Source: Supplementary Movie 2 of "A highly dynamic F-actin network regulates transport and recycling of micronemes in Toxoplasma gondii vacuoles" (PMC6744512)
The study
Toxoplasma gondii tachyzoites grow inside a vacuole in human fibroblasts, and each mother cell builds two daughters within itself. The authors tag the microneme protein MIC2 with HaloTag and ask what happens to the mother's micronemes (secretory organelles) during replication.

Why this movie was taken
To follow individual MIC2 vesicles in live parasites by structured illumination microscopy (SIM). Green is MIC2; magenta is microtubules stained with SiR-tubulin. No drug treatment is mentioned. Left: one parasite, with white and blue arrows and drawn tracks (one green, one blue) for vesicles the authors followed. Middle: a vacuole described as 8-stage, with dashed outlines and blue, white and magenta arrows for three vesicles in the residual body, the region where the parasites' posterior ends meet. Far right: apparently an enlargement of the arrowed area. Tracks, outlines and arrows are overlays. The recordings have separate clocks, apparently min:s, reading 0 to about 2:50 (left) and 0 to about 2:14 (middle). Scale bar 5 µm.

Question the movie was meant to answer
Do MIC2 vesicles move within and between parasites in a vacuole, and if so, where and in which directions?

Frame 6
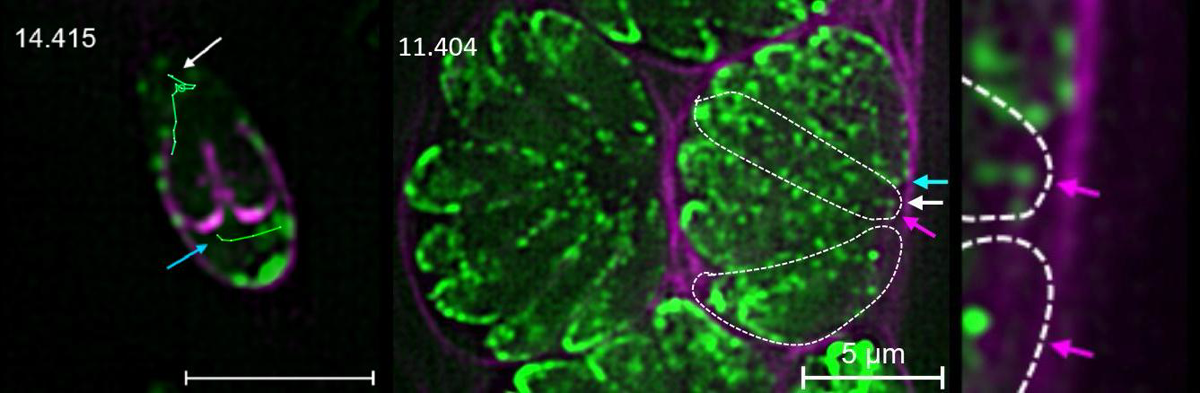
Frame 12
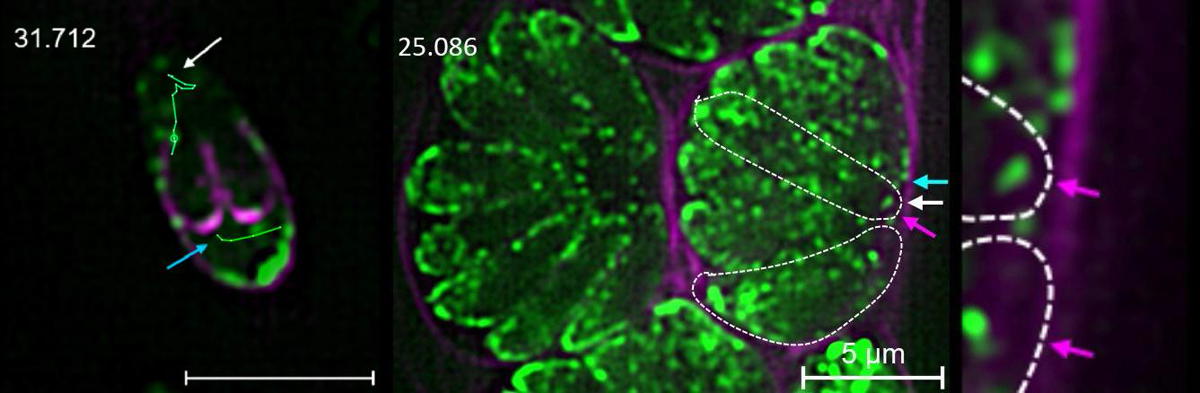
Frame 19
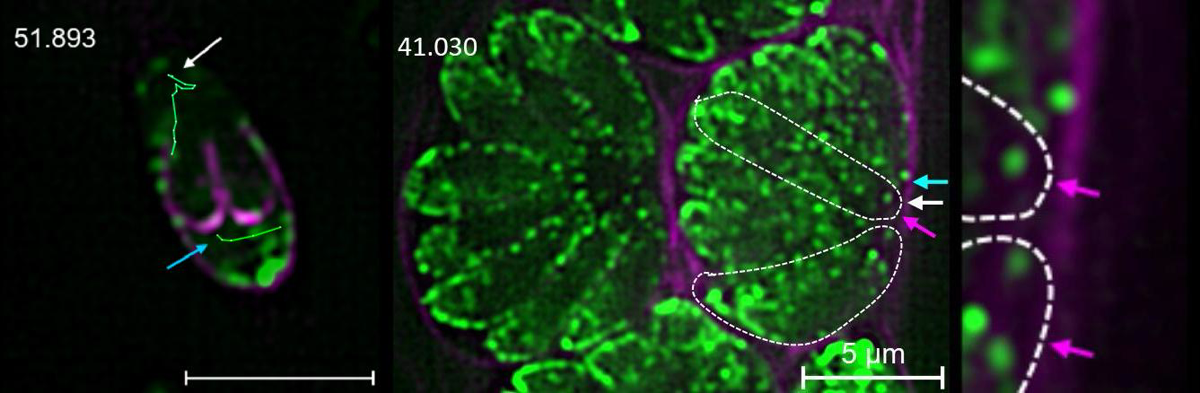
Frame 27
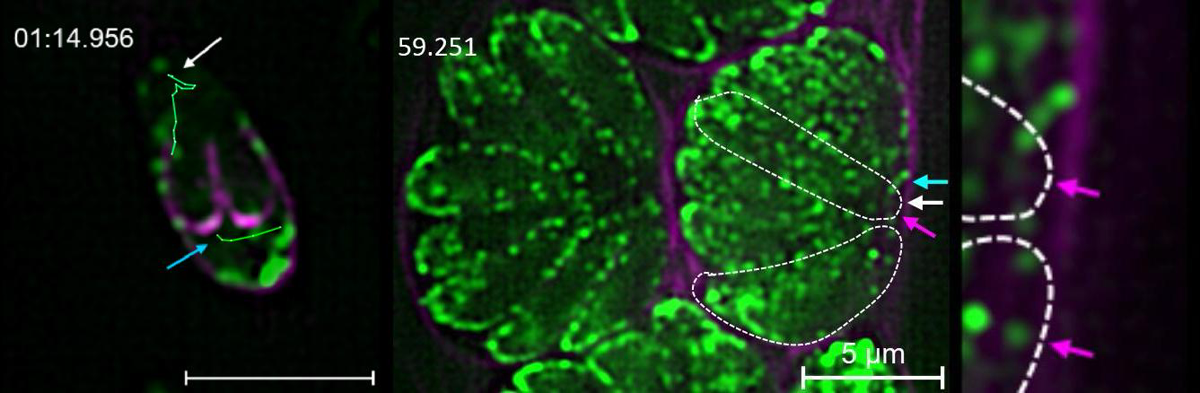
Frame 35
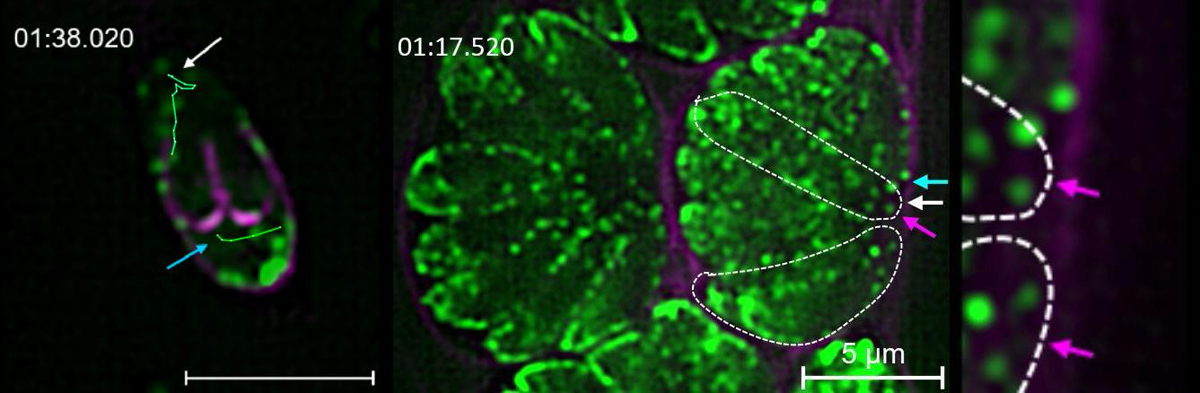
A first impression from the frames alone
One fixed spot on the border seems to serve as a two-way gate for MIC2 vesicles. Seen: the first export (frames 6-17), the faint gap vesicle that then enters the upper parasite (frames 24-31) and the second export (frames 54-60) all cross the upper parasite's border at nearly the same place, although the rest of that border is available. Vesicles pause there before crossing. Known: sister parasites keep a cytoplasmic connection at the residual body. Inference: this site is a stable, narrow, bidirectional opening, reused for about two minutes, rather than a broad open cytoplasm. Opposite-direction traffic would suggest mixed-polarity actin, opposing motors or partly diffusive passage.

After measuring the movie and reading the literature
Vesicles use one thin path both ways
In one vacuole of Toxoplasma parasites, two secretory vesicles leave a cell and a third enters it at nearly the same spot on its hand-drawn edge, which fits the narrow cell-to-cell connection already known there but does not show a gate.

No membrane, actin or depth information exists for this vacuole, so a gate cannot be tested here.

Toxoplasma sisters in a vacuole stay joined at their rear ends by the residual body. The first reader saw three MIC2 vesicles cross one parasite's border at one place and proposed a fixed two-way gate.

The crossings of the upper drawn outline are real: two vesicles leave (frames 4-18 and 52-60) and one enters from the gap (frames 24-30). All three cross within about 3 pixels, 0.04 um, which is finer than the microscope resolves. The inbound vesicle was not seen leaving the lower sister; it appears in the gap at frames 23-24. This is three events at one tip. The enlargement is the middle panel magnified, with stable registration.

The claim of one exclusive gate is not supported. The same outline is straddled, probably crossed, about 1.2 um away, and the lower outline is crossed about 0.5 um to the left. Two of three vesicles dwell near the border; the third does not, and the longest dwell is inside the tip.

A shared path explains the coincidence at least as well. The outbound routes agree over about 1 um and all three over about 0.4 um. Sideways spread is 0.05 um at the border and 0.04-0.05 um just inside each tip. It is wider (0.11-0.12 um) deeper in the upper tip, which a gate would also give, so this test does not decide. The outlines are hand-drawn, and passage above or below a tip remains possible.

My best reading, at about 55%, is a thin residual-body connection used in both directions. Actin as the track is inferred from other movies: four of five opened show actin strands near joined posterior ends with MIC2. I tracked no vesicles there, so repetition is untested.

Little is new. Supplementary Fig. 3 analyses this very route and traces both outbound transfers; the inbound vesicle matches an unmarked green arc in its kymograph. The text reports multidirectional transport. The nearest paper opened, PMC5477499, showed shared cytoplasm and a 322 nm basal passage; PMC6785269 showed 300 nm tubes; PMC5375643 showed vesicles moving along a filamentous path.

What remains is one unremarked inbound vesicle on the path of two outbound ones. It may be part of the first exported vesicle returning, since the lower signal dims as it appears, but that signal recovers by frame 27, so focus or overlay masking fits equally well.

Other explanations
1. A distinct fixed gate in the upper parasite's border: about 15%. For: 3 of 3 crossings within 0.04 um; 2 of 3 dwell nearby; wider spread deeper in the tip. Against: equally narrow spread just inside both tips; third event does not pause; other places on the outlines are straddled or crossed; outlines are not membranes. A thread through the known basal opening would look much the same, so the two are poorly separated.
2. Vesicles pass above or below the tips, or the whole strip is residual body and no parasite border is crossed: about 20%. For: the movie caption places the exchange in the residual body; outbound 1 is dim near the upper outline and brighter in the gap (5379 at frame 9, 43063 at frame 14). Against: dashes also mask signal there; nothing decisive.
3. Chance or mis-linking in a crowded field: about 10%. For: outbound 1 falls to 5536-5636 units in frames 5-6 and the inbound vesicle starts faint. Against: both outbound tracks are drawn independently by the authors, and a matching inbound arc is in their kymograph.
Opposing motors, mixed-polarity actin and diffusion cannot be separated.

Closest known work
Nearest: PMC5477499 (opened by passages): serial TEM and FRAP show shared cytoplasm and a connection through the basal complex about 322 nm wide; diffusion of 'even small vesicles' is suggested. Same: a narrow connection. Differs: no live vesicle tracks in passages read.
PMC6785269 (opened by passages): FIB-SEM openings and about 300 nm tubes, with FRAP. Differs: no vesicle traffic in passages read.
PMC5375643 (opened by passages): F-actin network connects parasites; GAPM1a vesicles move along a tubular or filamentous structure, described as extracellular. Differs: two-way use of one path not found in passages read.
PMC6744512 (source, opened): the same vesicles.
PMC6372287 (not opened, abstract): FRM3 at the residual body maintains cell-cell communication.
Left as new: one unmarked inbound vesicle on the path of two marked outbound ones.

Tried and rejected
Overlay drift: identical registration in five frames. Repeated frames: none before frame 61. Border waist: inconclusive. Exclusive site: rejected, other places straddled or crossed. Pause as gate signature: 2 of 3, and longer dwell elsewhere. Splitting of the first exported vesicle: lower signal falls 10317 to 3117 (frames 22-23) as the inbound particle appears, but recovers to 13054 by frame 27, so focus or dash masking fits as well. Middle panel as a second view: same data.

